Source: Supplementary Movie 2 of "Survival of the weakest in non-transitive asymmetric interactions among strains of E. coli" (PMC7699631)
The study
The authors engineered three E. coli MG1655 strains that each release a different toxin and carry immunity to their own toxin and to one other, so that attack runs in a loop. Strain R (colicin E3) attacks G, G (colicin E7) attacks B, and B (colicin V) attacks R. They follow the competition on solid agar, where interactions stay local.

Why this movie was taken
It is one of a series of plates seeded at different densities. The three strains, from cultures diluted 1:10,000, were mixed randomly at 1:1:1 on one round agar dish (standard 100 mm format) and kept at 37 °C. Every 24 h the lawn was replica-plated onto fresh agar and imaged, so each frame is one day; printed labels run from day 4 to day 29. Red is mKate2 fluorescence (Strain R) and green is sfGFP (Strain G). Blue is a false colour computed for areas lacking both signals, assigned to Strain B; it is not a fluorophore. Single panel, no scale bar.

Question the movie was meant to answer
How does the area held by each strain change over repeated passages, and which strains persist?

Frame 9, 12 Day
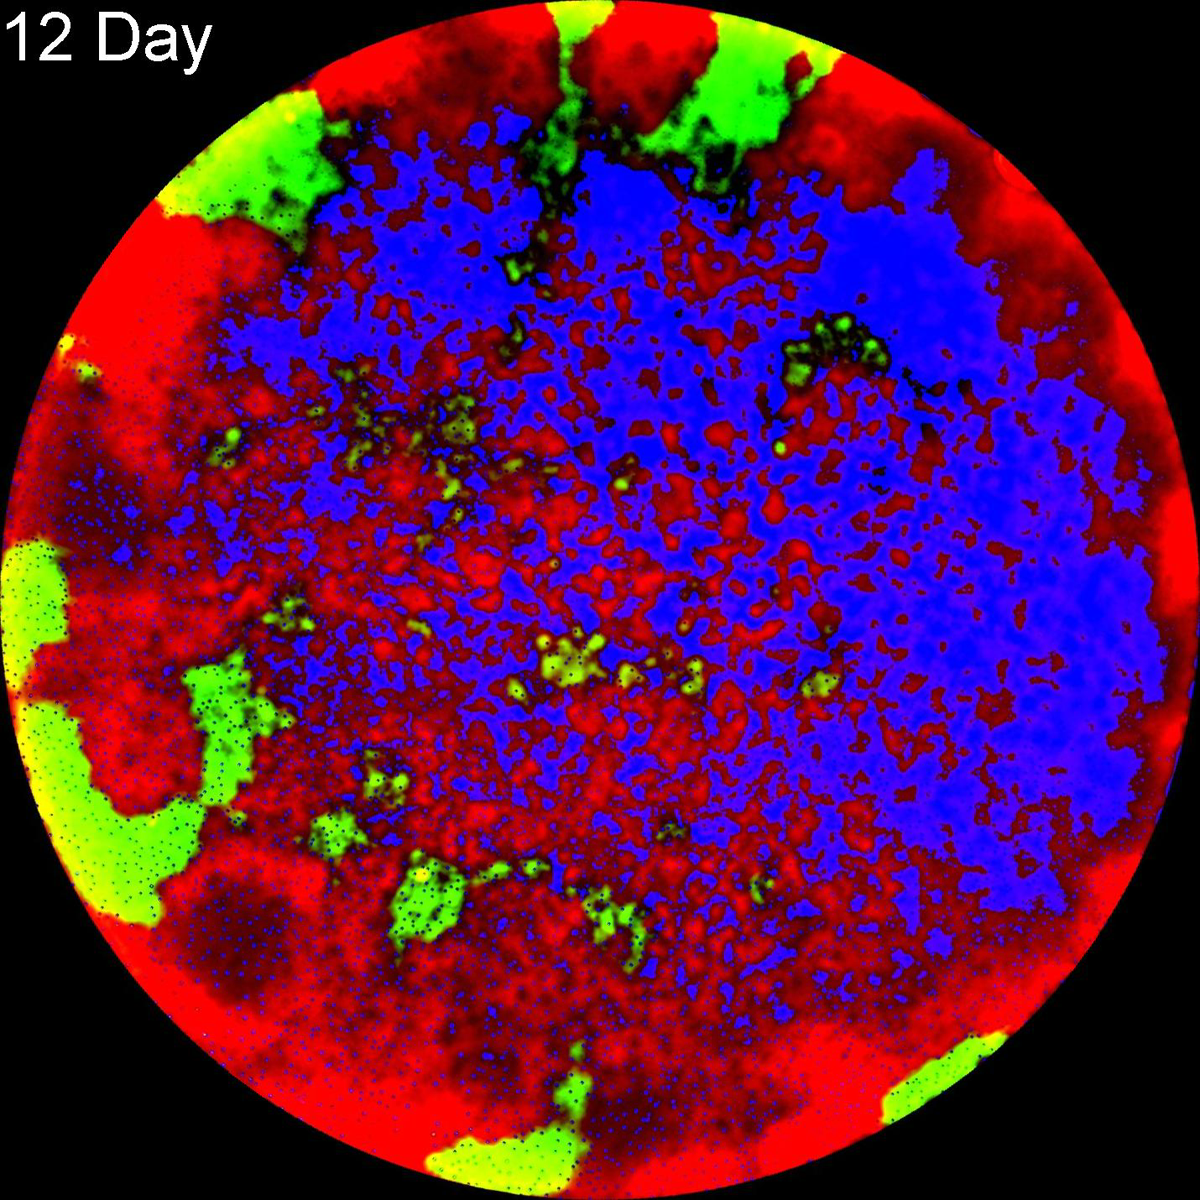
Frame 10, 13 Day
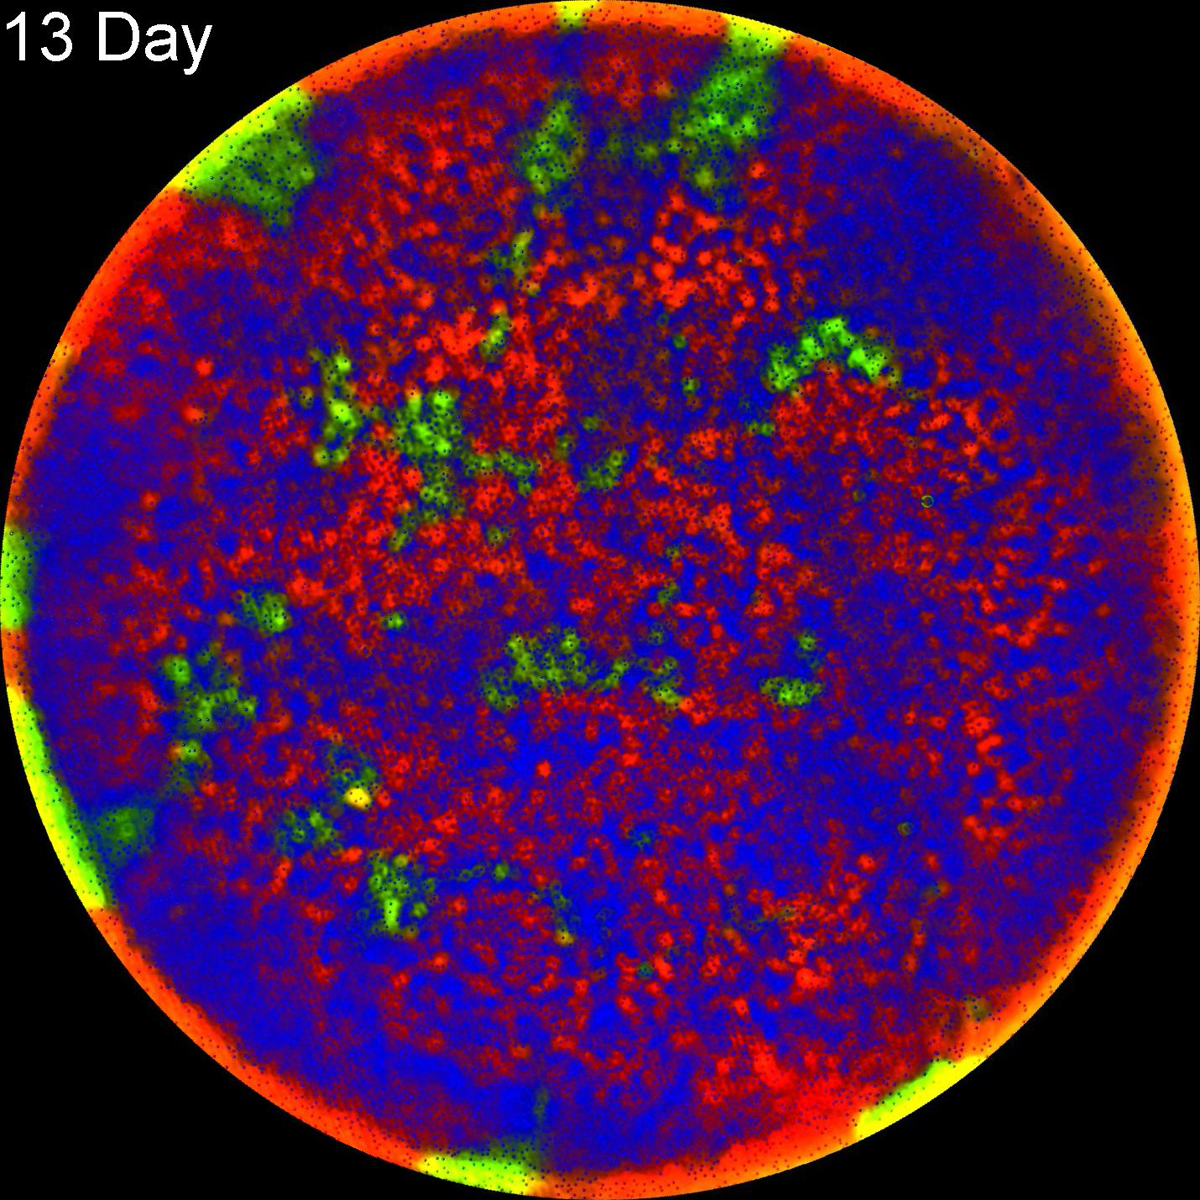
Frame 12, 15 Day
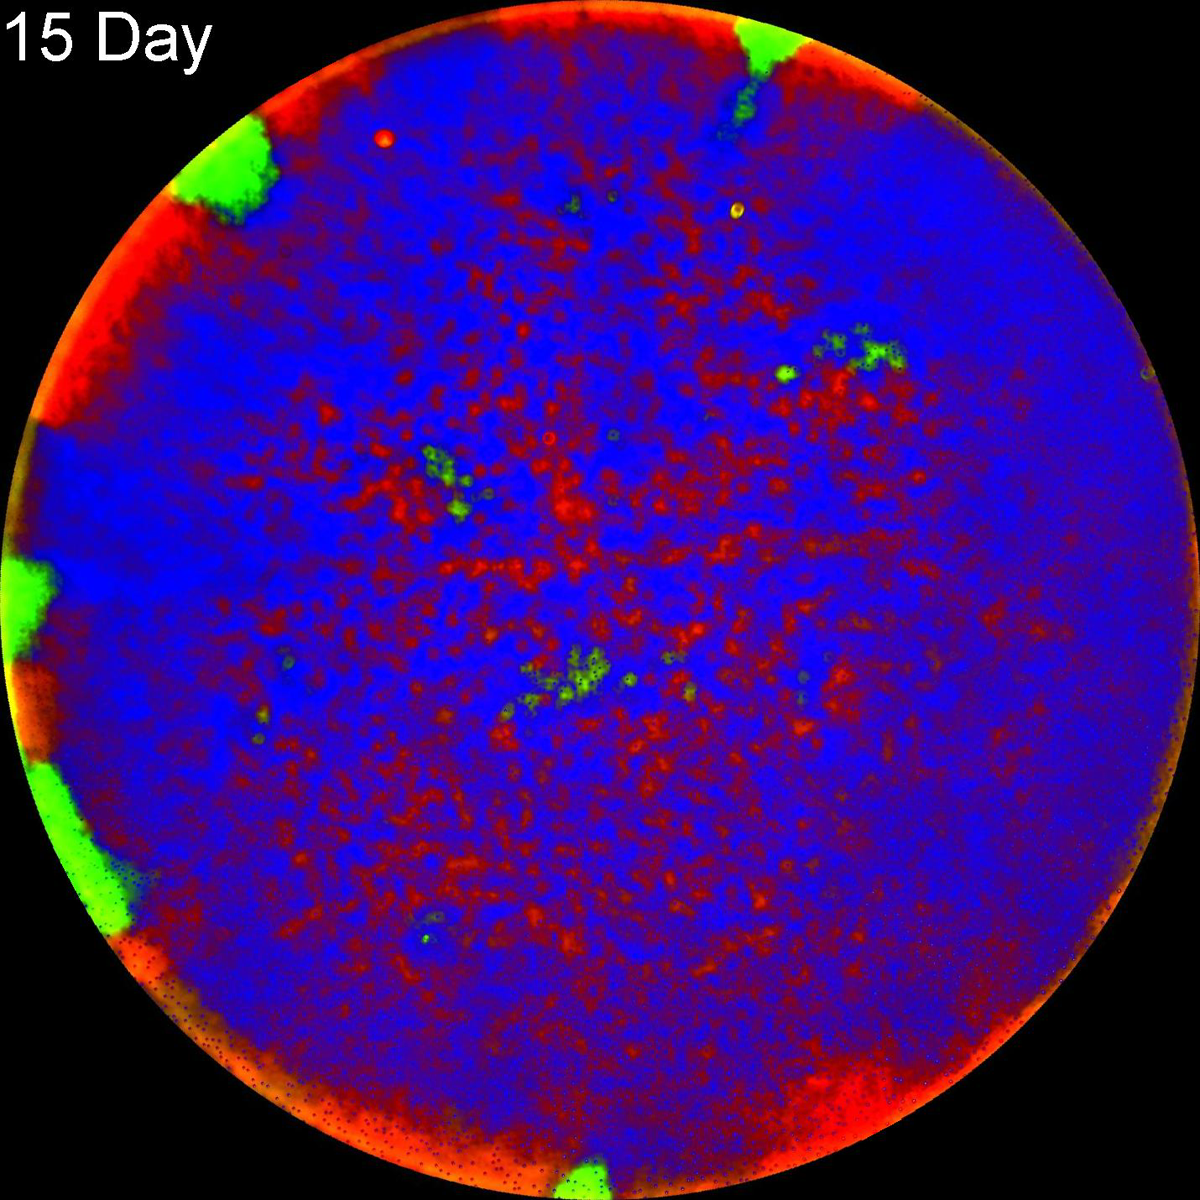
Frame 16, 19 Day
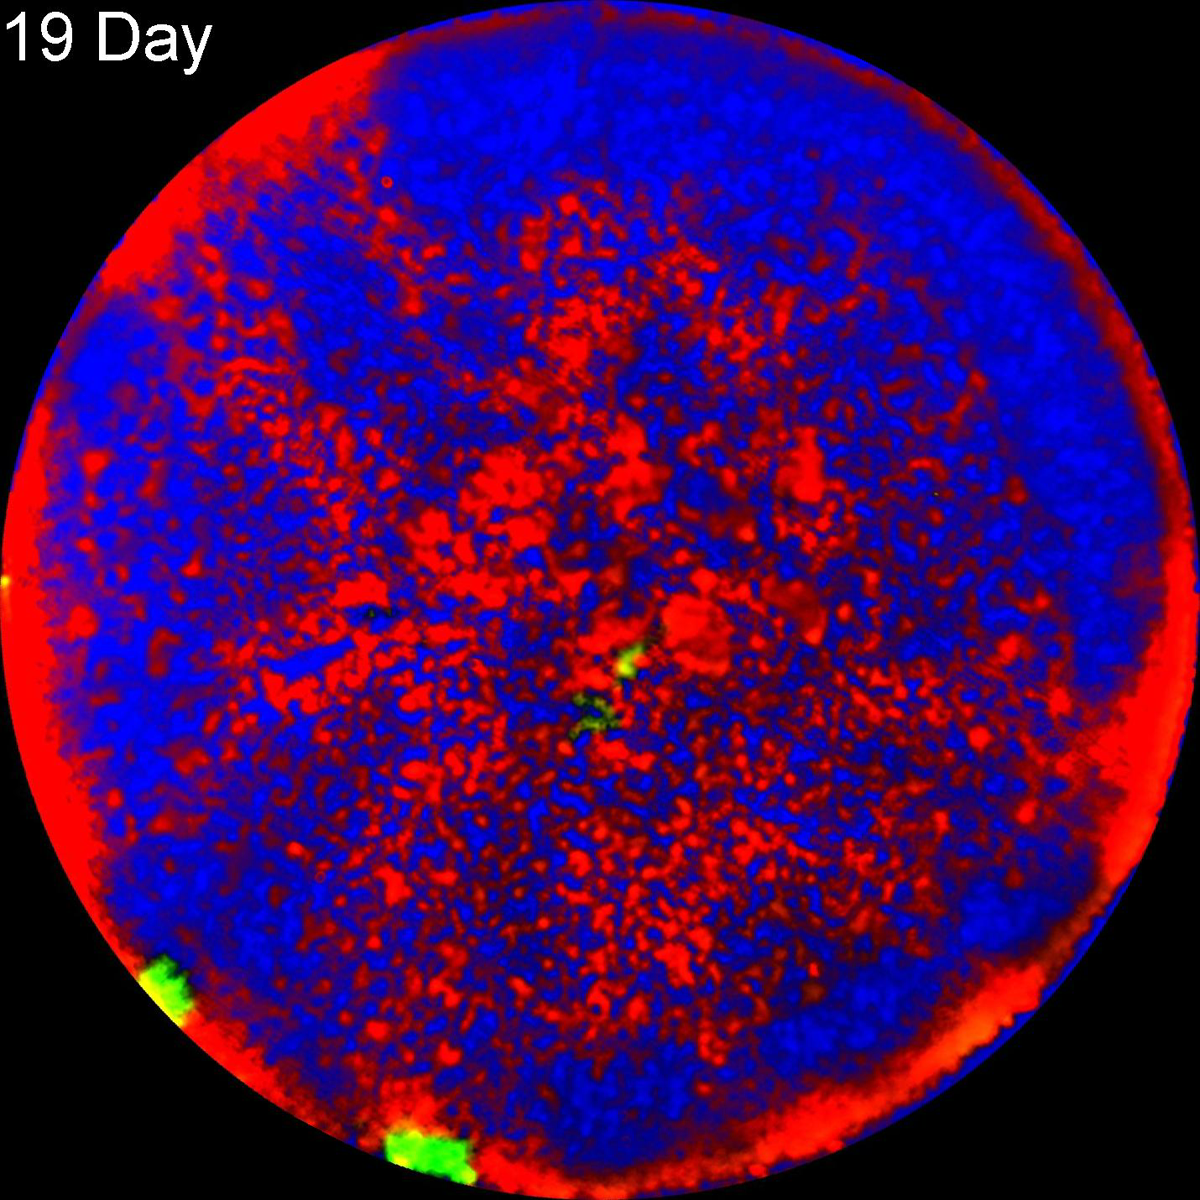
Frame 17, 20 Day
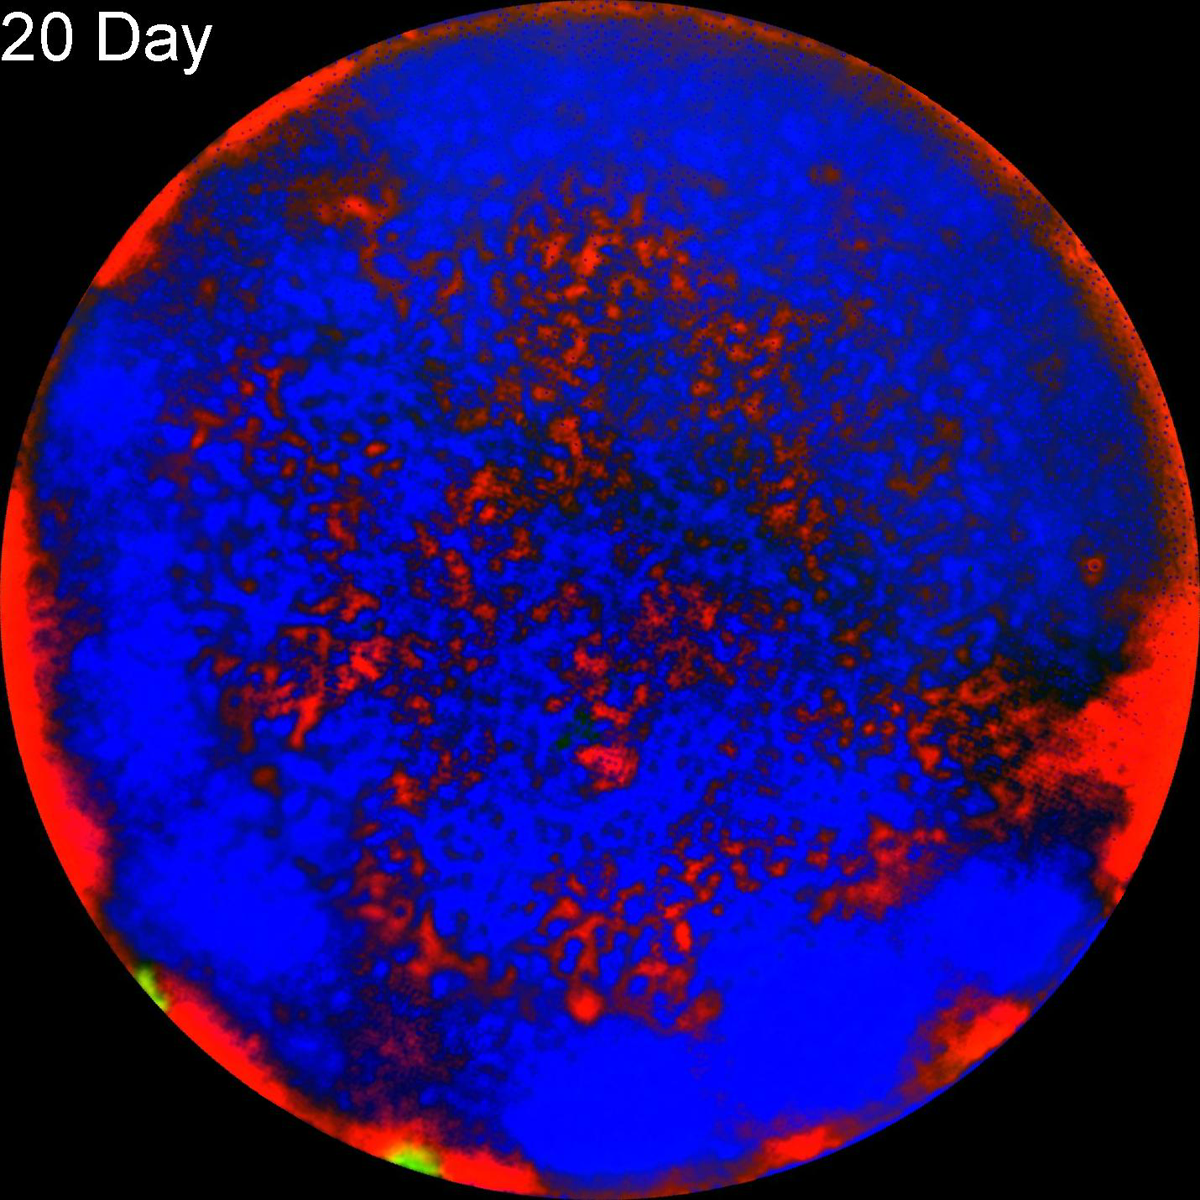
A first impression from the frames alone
R's late strongholds appear to sit on the footprints of vanished G domains. Seen, registered by eye: the turn can be set from G's own rim domains at days 17-18. Applying it to G's earlier map puts most G sites on or close to a late R stronghold. At the rim, G's upper-left, left, lower-left, bottom, lower-right and upper domains fall near R's left, lower-left, bottom, lower-right, right and upper-left blocks. Inside, the right-hand arc, the central remnant, the lower-left island and a small island right of centre fall near the upper-central, sub-central, lower and right-hand R clumps. The left interior islands match less well, and at least one R clump (upper left of centre) has no clear G ancestor. Inference: G kept its ground free of B through colicin E7. When R took that ground with colicin E3, it inherited B-free territory, whereas R elsewhere was already finely mixed with its killer. The R strongholds stand out only when the surrounding R-B mosaic fades, so this looks like selective survival. Each place would then pass from G to R to B, and R's rim bias could be inherited from G instead of being a protective effect of the margin. The notes do not make this link.

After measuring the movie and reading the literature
Last red refuges sit on vanished green territory
In a three-way bacterial war on agar, the last patches of the red strain lie mostly where the already vanished green strain had held out longest, clearly on two randomly seeded dishes and more weakly on two gridded ones, but the cause was not tested and one of two dishes with the loop reversed did not show it.

Three strains attack in a loop on these dishes: R kills G, G kills B, B kills R. G vanishes first, then B slowly takes the dish from R. The reader proposed that R's last patches lie on G's former ground.

First, what is missing. No dish carried a toxin-free G, B was never counted, and every dish was run once. Cause is therefore not shown. One of two dishes with the loop reversed speaks against a general rule.

The match itself is real. Passages register at one clear angle, including the turn at days 17-18 and another of about 159 degrees at days 25-26 that the reader missed. All nine larger interior R clumps of day 22 lie at least half on late G ground, or within 1% of dish diameter of it; 78% of interior R does, against 38±7% for rotated maps. G's day-13 map ranks day-22 R with AUC 0.82 (null 0.48±0.06), and red alone gives the same. R's excess rises in order with the last day G stood there, and R's own density on days 4-10 predicts almost nothing. At the rim the match holds on day 22 but not on day 24, so inheritance of R's rim bias is unsettled.

Elsewhere it is seen in the interior on four of four RPS-1 dishes, but clearly and lastingly on two: this one and the 1:1000 dish. On the gridded low-density dish it is weak, and on the medium one it is lost by day 10. With the loop reversed, the low-density dish agrees from few pixels and the medium one does not. The authors' lattice movie gives a modest match.

The mechanism is partly supported. After G leaves, its ground holds less B than distant ground, yet it is B-poor rather than B-free and the advantage spills outside. G's history adds to R's own density of days 16-19 here, but adds little on the 1:1000 dish, where R's mid-run state already carries the pattern. In my lattice runs local lack of B mattered most; G ground helped little, and not at all when G was harmless to B. Large pure R fronts could explain it as well.

The paper states that R could invade ground newly taken by G on one dish, and shows stills, but no figure I viewed measures the link. The nearest other paper opened, on printed colicin refuges, concerns present arrangement. What is left as new is the measured legacy on RPS-1 dishes. The literature search covered titles and abstracts only.

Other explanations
1. Chance or misregistration: against it, rotation nulls exceeded and one clear angle per day. 2%.
2. Green bleed-through or hidden G: for it, green in Movie 2 also matches on day 22 (AUC 0.74-0.84), but the signal is tiny (1.9 against 1.0 grey levels, red 63 against 4); in Movie 1 green is 0.48-0.55 on days 20-24 while red keeps the match. 3%.
3. R simply denser there: against, days 4-10 predict almost nothing. For, R on days 16-19 predicts better than G does, and in Movie 1 mid-run R leaves little for G to add. This can be a later step of the same succession, so it is partly not a rival. 15%.
4. Fixed favourable places, such as rim or agar height: against, comparison within radius and interior match; still open for the rim, where day 24 and late Movie 1 fail. 10%.
5. Large pure R fronts formed while overrunning G, so domain size rather than lack of B: not separated from the favoured account by any test here. 30%.

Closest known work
Nearest: PMC7699631 (source, opened), same dishes, succession and survival of the weakest stated. New here: day-by-day registration and the measured link between late R positions and earlier G ground.
PMC7870943 (opened, passages): printed E. coli colicin strains; spatial segregation gives refuges because cells nearest a producer absorb toxin. Same: refuge from colicins through spatial structure. Differs: refuge comes from present arrangement, not from ground left by a vanished strain.
PMC5137108 (opened, passages): cyclic-dominance model with fixed site-specific invasion rates. Same: site matters. Differs: differences are imposed.
PMC10024984, PMC4614474 (search openings only, not opened): E. coli cyclic games with nutrients; territory competition on surfaces.

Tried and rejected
General rule across both loops: dropped, since the RPS-2 medium dish went the other way. Mirror registration: no better than background. Chaining across days 25-26 failed (fit about 0.3), so frames 23-26 were left out. Early R density as predictor: near zero. Depth gradient: absent until days 21-24. G adding to mid-run R: passes in Movie 2, fails in Movie 1. RPS-2 low day-2/3 masks not used because grid registration was ambiguous (r 0.52 against 0.41). First Movie 5 script gave no output, rerun. Own low-density lattice runs did not reproduce the strength on the dishes. The part of a check with small-shift and fine-rotation tests was cut off in the output and is not used.

